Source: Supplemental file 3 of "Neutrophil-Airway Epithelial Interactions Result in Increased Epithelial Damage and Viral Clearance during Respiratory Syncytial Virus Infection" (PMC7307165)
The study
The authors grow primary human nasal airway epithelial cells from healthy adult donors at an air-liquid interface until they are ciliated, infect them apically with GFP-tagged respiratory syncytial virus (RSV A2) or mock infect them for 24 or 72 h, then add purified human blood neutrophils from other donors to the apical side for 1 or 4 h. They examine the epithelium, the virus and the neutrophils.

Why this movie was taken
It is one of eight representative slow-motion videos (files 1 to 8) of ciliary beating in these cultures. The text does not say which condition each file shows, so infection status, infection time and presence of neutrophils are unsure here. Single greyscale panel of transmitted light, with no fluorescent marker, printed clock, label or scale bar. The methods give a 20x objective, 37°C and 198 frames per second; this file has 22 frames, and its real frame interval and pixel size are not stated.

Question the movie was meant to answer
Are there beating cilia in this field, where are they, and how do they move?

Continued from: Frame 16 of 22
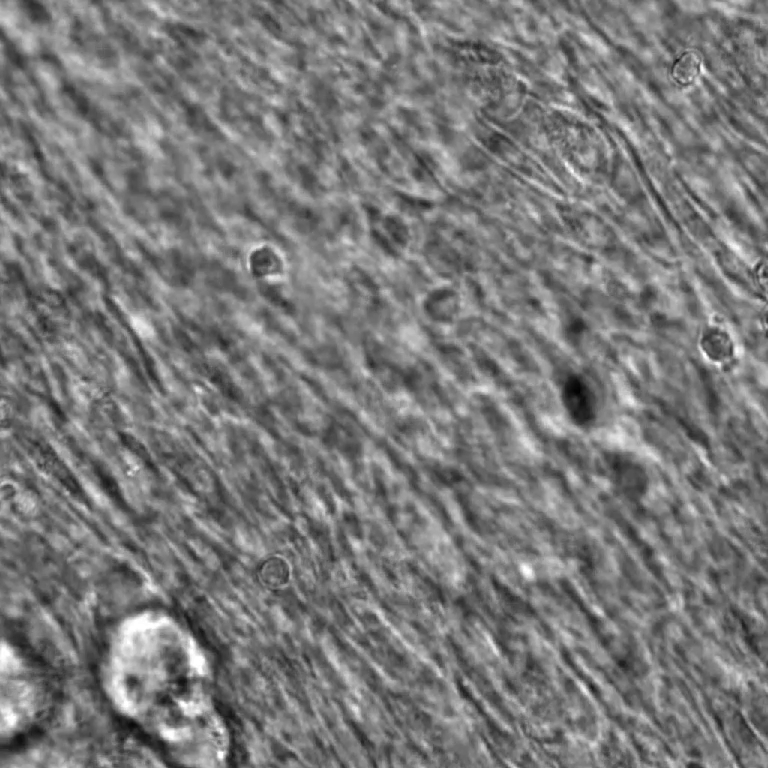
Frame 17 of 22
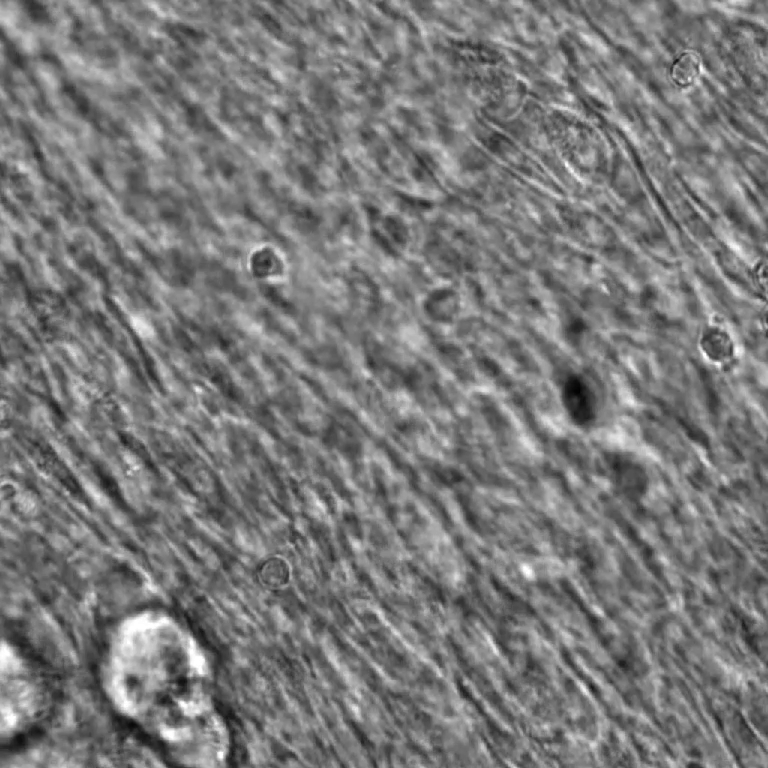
The rounded body is still recovering toward the dark oval body, mainly by righting itself. The rim that had tipped outward moves in by about one-thirtieth of the body's width while the opposite rim draws back slightly, so the body narrows again. Its dark spot tightens and moves about three times further, which fits untipping or rolling more than sliding. This way back has taken two steps where earlier pushes toward the oval body took one, so the body has no fixed fast and slow phase.

Beside the ring-shaped body, short streaks and bright flecks rearrange while the long strands stay fixed, and the pattern partly repeats that of four to five frames ago, as it does in the other active patches. Recurrent motion over a stationary layer makes beating cilia the best explanation for all of them. No shaft or stroke direction can be read, and the layer between patches shows no transport.

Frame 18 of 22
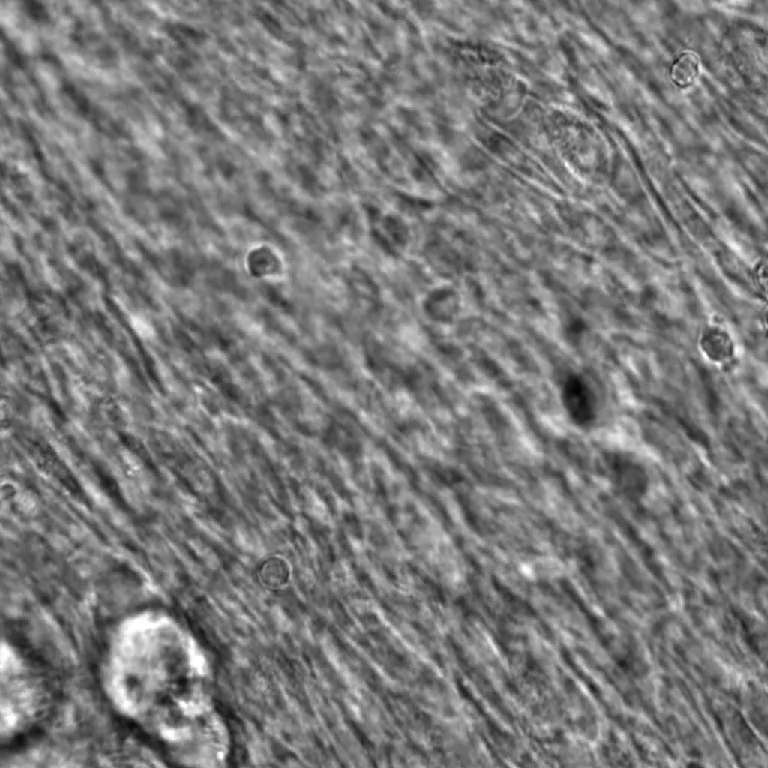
The rounded body is thrown away from the dark oval body again, its largest step so far. The rim on that side moves by about one-eleventh of the body's width, but the opposite rim moves only about a fifth as far, and the central dark spot moves furthest of all. The body therefore stretches, tips or rolls outward more than it slides. A push this strong after weaker ones suggests that neighbouring cilia happened to act together, or that the body lost some grip on a tether.

The texture in the ciliated patches now resembles its pattern of about five frames ago and is opposite to that of two frames ago. The cilia thus keep the same rhythm as before and did not beat abruptly faster. Beside the ring-shaped body, short streaks rearrange again over a stationary layer, and the long strands show no transport.

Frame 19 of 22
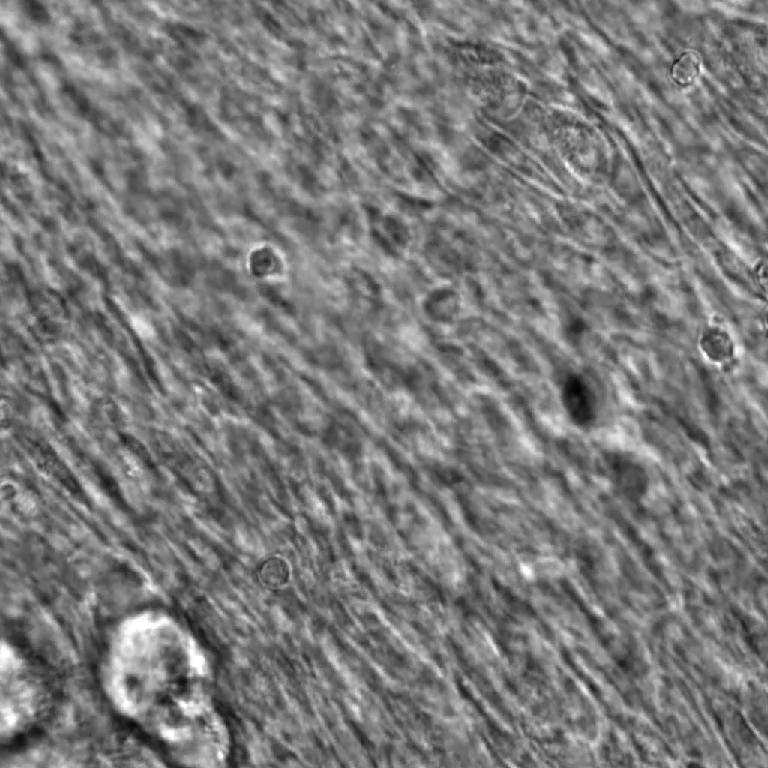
The rounded body has already swung back toward the dark oval body, so the strong outward throw lasted only one step. The rim that was thrown out recovers roughly one-seventeenth of the body's width, the other rim follows by about a third as much, and the central dark spot moves furthest, so the body rights itself as it slides. Repeated reversal with rocking best fits cilia jostling a loosely held body.

The body's returns remain unevenly spaced, but the ciliated patches do not share this irregularity. The small patch beside the body darkens again, four frames after its last darkening, and short streaks near the ring-shaped body rearrange as they did four to five frames ago. Cilia beating regularly within each patch, but out of step around the body, would give a steady patch and an erratic passenger. No shaft is resolved and the long strands show no transport.

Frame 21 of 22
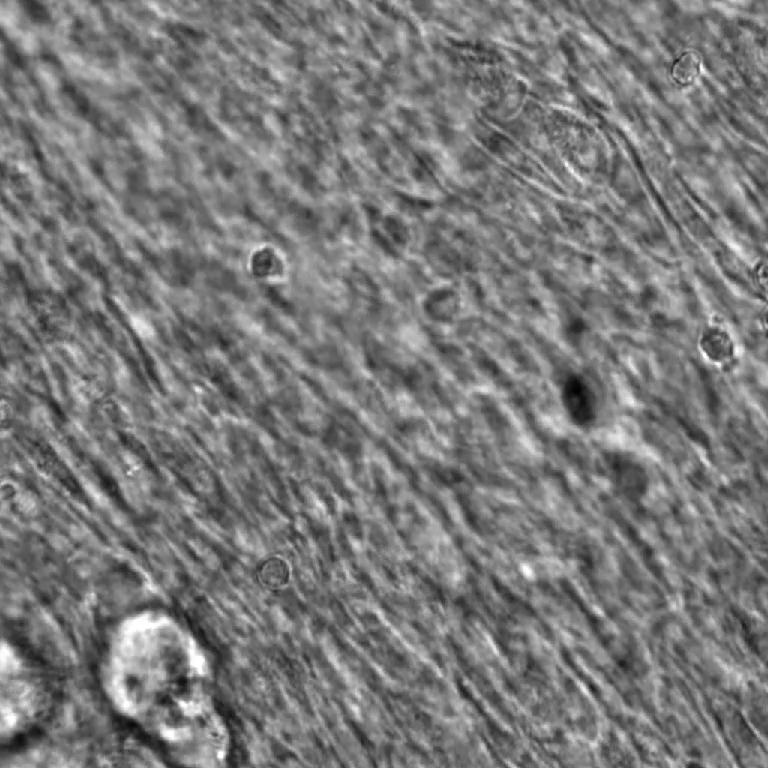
The rounded body finishes its return toward the dark oval body and stops. The rim that had been thrown out recovers another one-twentieth or so of the body's width, almost all in the first step; in the second it hardly moves and the opposite rim draws back a little. Together with the previous step this cancels the strong outward throw at frame 18. The body is therefore jostled about a tethered or trapped position, not carried along by mucus flow.

The small dark patch beside the body fades, and the dark streak beneath it changes at the end nearest the body. The patch has done this on about a four-frame rhythm, so cilia changing position there is more likely than a change in the body's own diffraction fringe.

Fine streaks beside the ring-shaped body also rearrange and again partly repeat their pattern of four to five frames ago, like the other ciliated patches. Beating continues, although no single shaft or stroke direction is resolved.

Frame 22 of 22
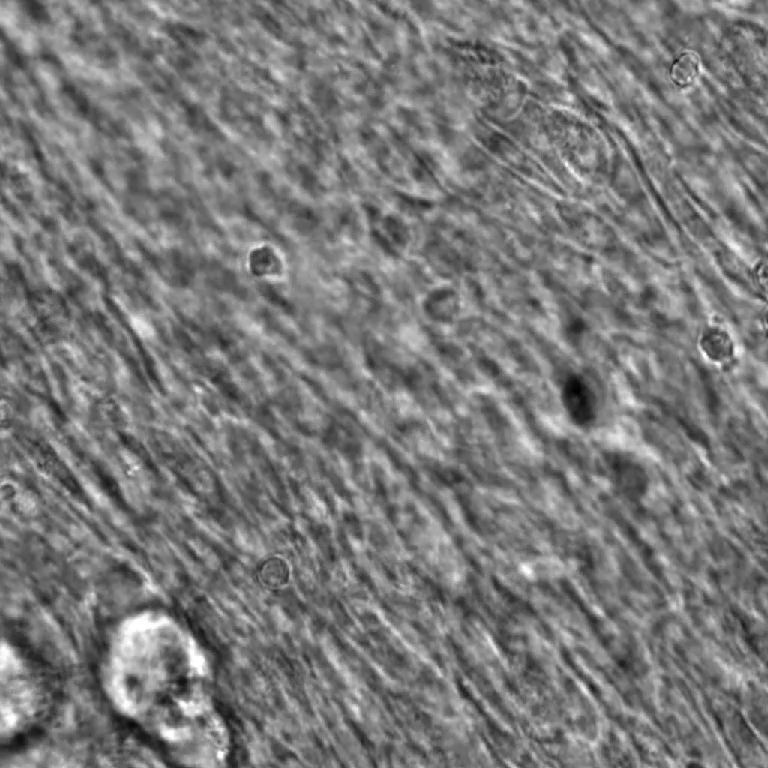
The rounded body swings away from the dark oval body once more, so the force on it alternates to the last frame. The rim facing away from the oval body moves by about one-eighteenth of the body's width, the opposite rim only about a fifth as far, and the dark spot inside moves furthest and is reshaped, so the body again tips or stretches more than it slides.

Beside the ring-shaped body, short streaks and flecks rearrange once more, and the ciliated patches resemble their pattern of about four frames ago. Over the movie more than two dozen patches, together about a fifth of the field, have moved this way, with periods from roughly four to five and a half frames. They are therefore not locked to one beat, as expected of separate multiciliated cells. The layer between them ends where it began, so no net transport is visible.

Beating cilia are the best explanation, read from recurring local motion and not from resolved shafts. Neither the body's identity nor the culture's treatment can be read from it.

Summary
In airway epithelium, multiciliated cells use dynein to bend their cilia, and coordinated beating moves mucus and loose cells. Here more than two dozen separate patches, together about a fifth of the field, carry fine texture that swings away and returns throughout frames 1 to 22. Each cycle takes about four to five frames (roughly 3.7 to 5.5 between patches), so the movie holds about five beats. The streaked layer between patches, probably mucus strands or elongated cells, stays still, and no net transport is visible.

Two refractile bodies are rocked by this activity. One, beside the dark oval body, swings back and forth by up to about a tenth of its width, reaching toward the oval body at frames 3, 7 and about 16–17 and 20–21, and away from it at frames 1, 6, 9, 15, 18 and 22. Its rims and interior move unequally, so it tips or stretches as well as slides. The other, in the far corner opposite the large lobed masses, swings by about one twenty-fifth of its width in a regular cycle of about 4.7 frames.

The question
Yes: there is rhythmic motion best explained by beating cilia, scattered over the whole field in patches. Most patches are elongated along the streaks and are about as wide as the rounded body or a little wider, so each is probably one or a few ciliated cells. Prominent ones lie beside the ring-shaped body, around the rocking rounded body and at the far corner. Within a patch the pattern is opposite after about two frames and similar again after four to five. Randomly reordered frames do not give this rhythm, and the quiet layer lacks a peak at this frequency, so noise or compression is an unlikely cause. Patches differ in period, so they are not locked together.

Single cilia, stroke direction and stroke shape are not resolved. Frequency in hertz cannot be measured. At 198 frames per second the cycle would mean about 45 Hz, too fast; a related study recorded at that rate found about 13 to 15 Hz in RSV-infected nasal cultures (PMC7406857). If that applies, these frames are about 15 to 18 ms apart. If frames were dropped, faster beats could also appear slower than they are. Four of the paper's other recordings that I compared (files 1, 2, 5 and 8) show similar rhythmic patches, so beating alone does not identify this culture's treatment.

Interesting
1. Beating occurs without visible transport, and loose bodies rock in place. The patches may be too sparse and unsynchronised to drive flow, or mucus may tether the bodies. Confidence is moderate for the rocking and low for the cause. Tracer beads, longer recordings and gentle apical washing would separate these.

2. The rounded body is an erratic passenger. The small patch next to it darkens about every four frames (4, 7–8, 11–12, 15 and 19), while the body's swings vary in size and timing and its dark spot moves more than its rims. Several cilia out of step may push it, or its contents may move. Confidence is low to moderate. A neutrophil marker and membrane dye at higher magnification, with and without a ciliary dynein inhibitor, would test this.

3. Many ciliated patches are elongated along the long static streaks. Ciliated cells may share the layer's alignment, or overlying mucus strands may leave only slots through which cilia are seen. I am confident of the alignment but not of its cause. Focus stacks with acetylated-tubulin, mucin (MUC5AC, MUC5B) and E-cadherin staining at the same positions would distinguish them.

